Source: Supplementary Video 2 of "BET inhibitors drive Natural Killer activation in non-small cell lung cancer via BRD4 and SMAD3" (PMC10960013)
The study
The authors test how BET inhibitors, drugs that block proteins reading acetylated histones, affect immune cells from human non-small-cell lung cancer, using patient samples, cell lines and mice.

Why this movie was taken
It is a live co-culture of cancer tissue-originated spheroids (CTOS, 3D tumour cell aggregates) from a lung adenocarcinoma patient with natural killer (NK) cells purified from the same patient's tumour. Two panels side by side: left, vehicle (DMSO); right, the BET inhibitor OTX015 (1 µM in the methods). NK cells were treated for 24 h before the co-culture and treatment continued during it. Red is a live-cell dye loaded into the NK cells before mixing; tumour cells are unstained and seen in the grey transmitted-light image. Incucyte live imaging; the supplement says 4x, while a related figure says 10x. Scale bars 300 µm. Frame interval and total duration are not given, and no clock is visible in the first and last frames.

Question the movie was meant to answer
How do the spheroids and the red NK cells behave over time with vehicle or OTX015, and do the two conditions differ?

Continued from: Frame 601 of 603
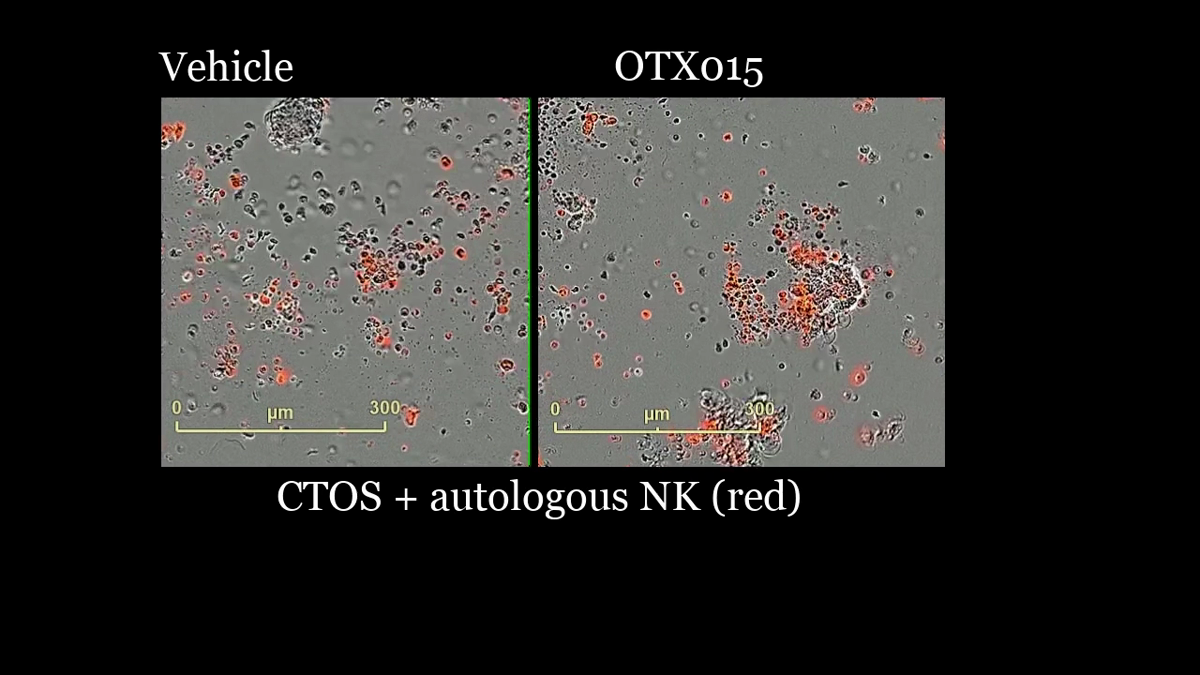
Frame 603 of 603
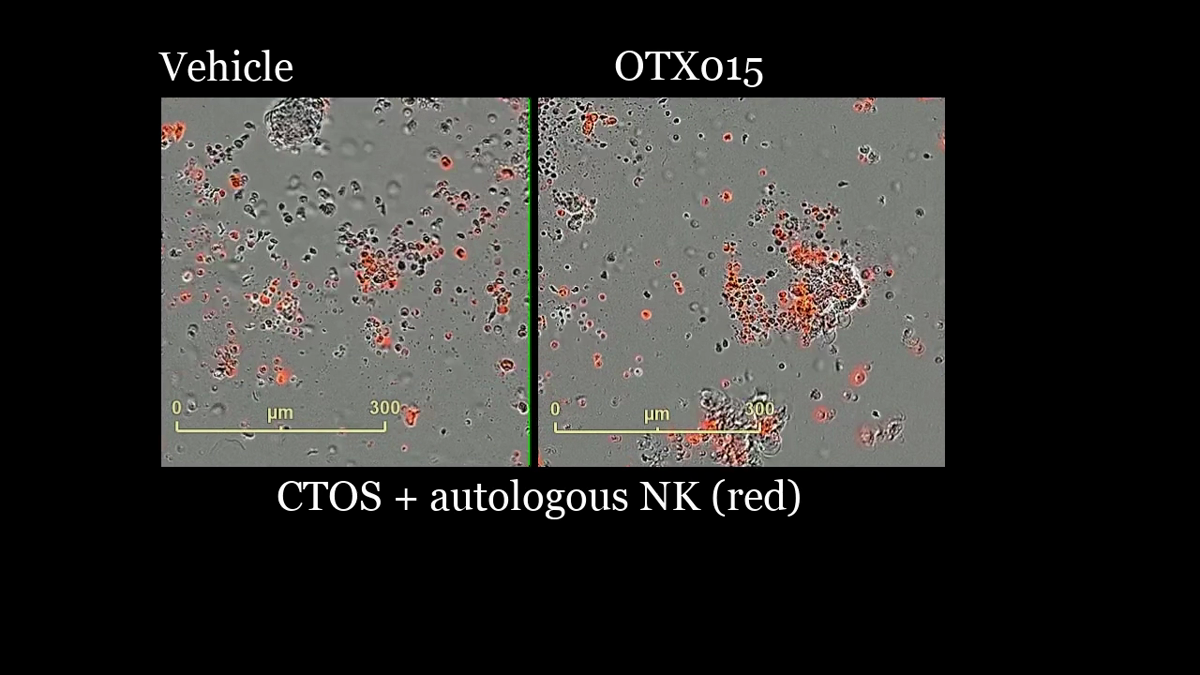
Neither population visibly changes between the last two views. In OTX015, NK cells hold the same positions on the tumour and along the bridge to the neighbouring NK group, and the thin-walled bubbles on both aggregates are unaltered. In vehicle, the spheroid is still cohesive, with most NK cells away from it. Even the freely scattered single cells have not moved, so this is probably the same recorded time point shown again; it does not mean that NK cells have stopped crawling or that killing has ended.

The movie therefore closes with NK cells still engaged on a loosened but recognisable tumour in OTX015, and an intact, largely unengaged spheroid in vehicle. The drug may have restored NK function, but the movie cannot separate that from its direct effects on the tumour cells.

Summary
NK cells crawl over targets and, if activating signals win, kill through perforin and granzymes. OTX015 displaces BET proteins from chromatin, which could alter NK and tumour cells alike. The movie holds only 21 recorded images, each shown for about 30 frames, so paths between them are unseen. Their spacing is not given; if it matched the 2 h of this paper's clocked Video 3, they would span about 40 h.

At frame 1, most NK cells are scattered. The OTX015 spheroid is already larger, looser and touched by labelled cells. The share of the field's label within 80 µm of the tumour's centre rises from 7% at frame 1 to 26% by 61 and 49% by 211, then stays at 32–49%. The tumour moves away from a neighbouring NK group that stays in place (331, 421), carrying its own NK cells, and later returns (571–601). Granular bodies and thin-walled bubbles appear, but the core, sometimes hidden by small cells, is still recognisable at 603.

In vehicle, the same share stays at or below 6% in all but one image (14% at 31), although loose cells increase from about 55 to 200. A few NK contacts last (421–481). The spheroid stays cohesive, rounds up and travels about 180 µm by 331, while most NK cells remain in a distant band.

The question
The movie answers this partly. The conditions clearly differ in these two fields: with OTX015, NK cells gather on the tumour and remain engaged as its structure loosens (frames 91, 211, 361, 603); with vehicle, contacts are few and the spheroid stays cohesive (211, 361, 481, 603). This fits restored NK killing, but does not show it. The spheroids differed at frame 1, only one main spheroid per condition is followed, and no death marker or drug-only control is present. OTX015 alone slows growth of some lung cancer lines (PMC5354535), and NK cells may stick without killing. Elsewhere BET inhibition has reduced NK killing (PMC7953504) or made neuroblastoma cells more resistant to it (PMC6481332), but made myeloma cells more sensitive (PMC5131470), so the direction cannot be assumed. In the paper's H1299 spheroid movie (Video 4), NK92 cells cover the spheroid in both conditions, so the contrast seen here is not universal.

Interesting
1. The vehicle spheroid changes from irregular (frames 1, 211) to rounder, and its outline grows from roughly 4,000 to 6,000 µm² (by 391–481). Its tumour cells may be rebuilding junctions and growing despite NK contact. Rounding and a larger outline are fairly certain; growth is not, because flattening or rotation also changes outline. Test with 3D volume imaging, E-cadherin staining and EdU, with and without NK cells.

2. Thin-walled bubbles recur on OTX015 aggregates (421, 481, 571–603). They could mark lytic death, including gasdermin-mediated pyroptosis or secondary necrosis. I am moderately sure of ballooning but unsure of its cause or cell type. Test with a membrane-impermeant dye, caspase and gasdermin assays, perforin inhibition and OTX015 without NK cells.

3. NK cells cluster away from tumours in both wells (241, 361, 603), among many unlabelled small cells whose numbers rise. Mutual adhesion could limit or supply tumour engagement, and unlabelled cells could be NK cells that lost or diluted dye by dividing. Clustering and the rise are clear; the explanations are guesses. Test with LFA-1 blockade, CD45/CD56 staining and tracking at short intervals.

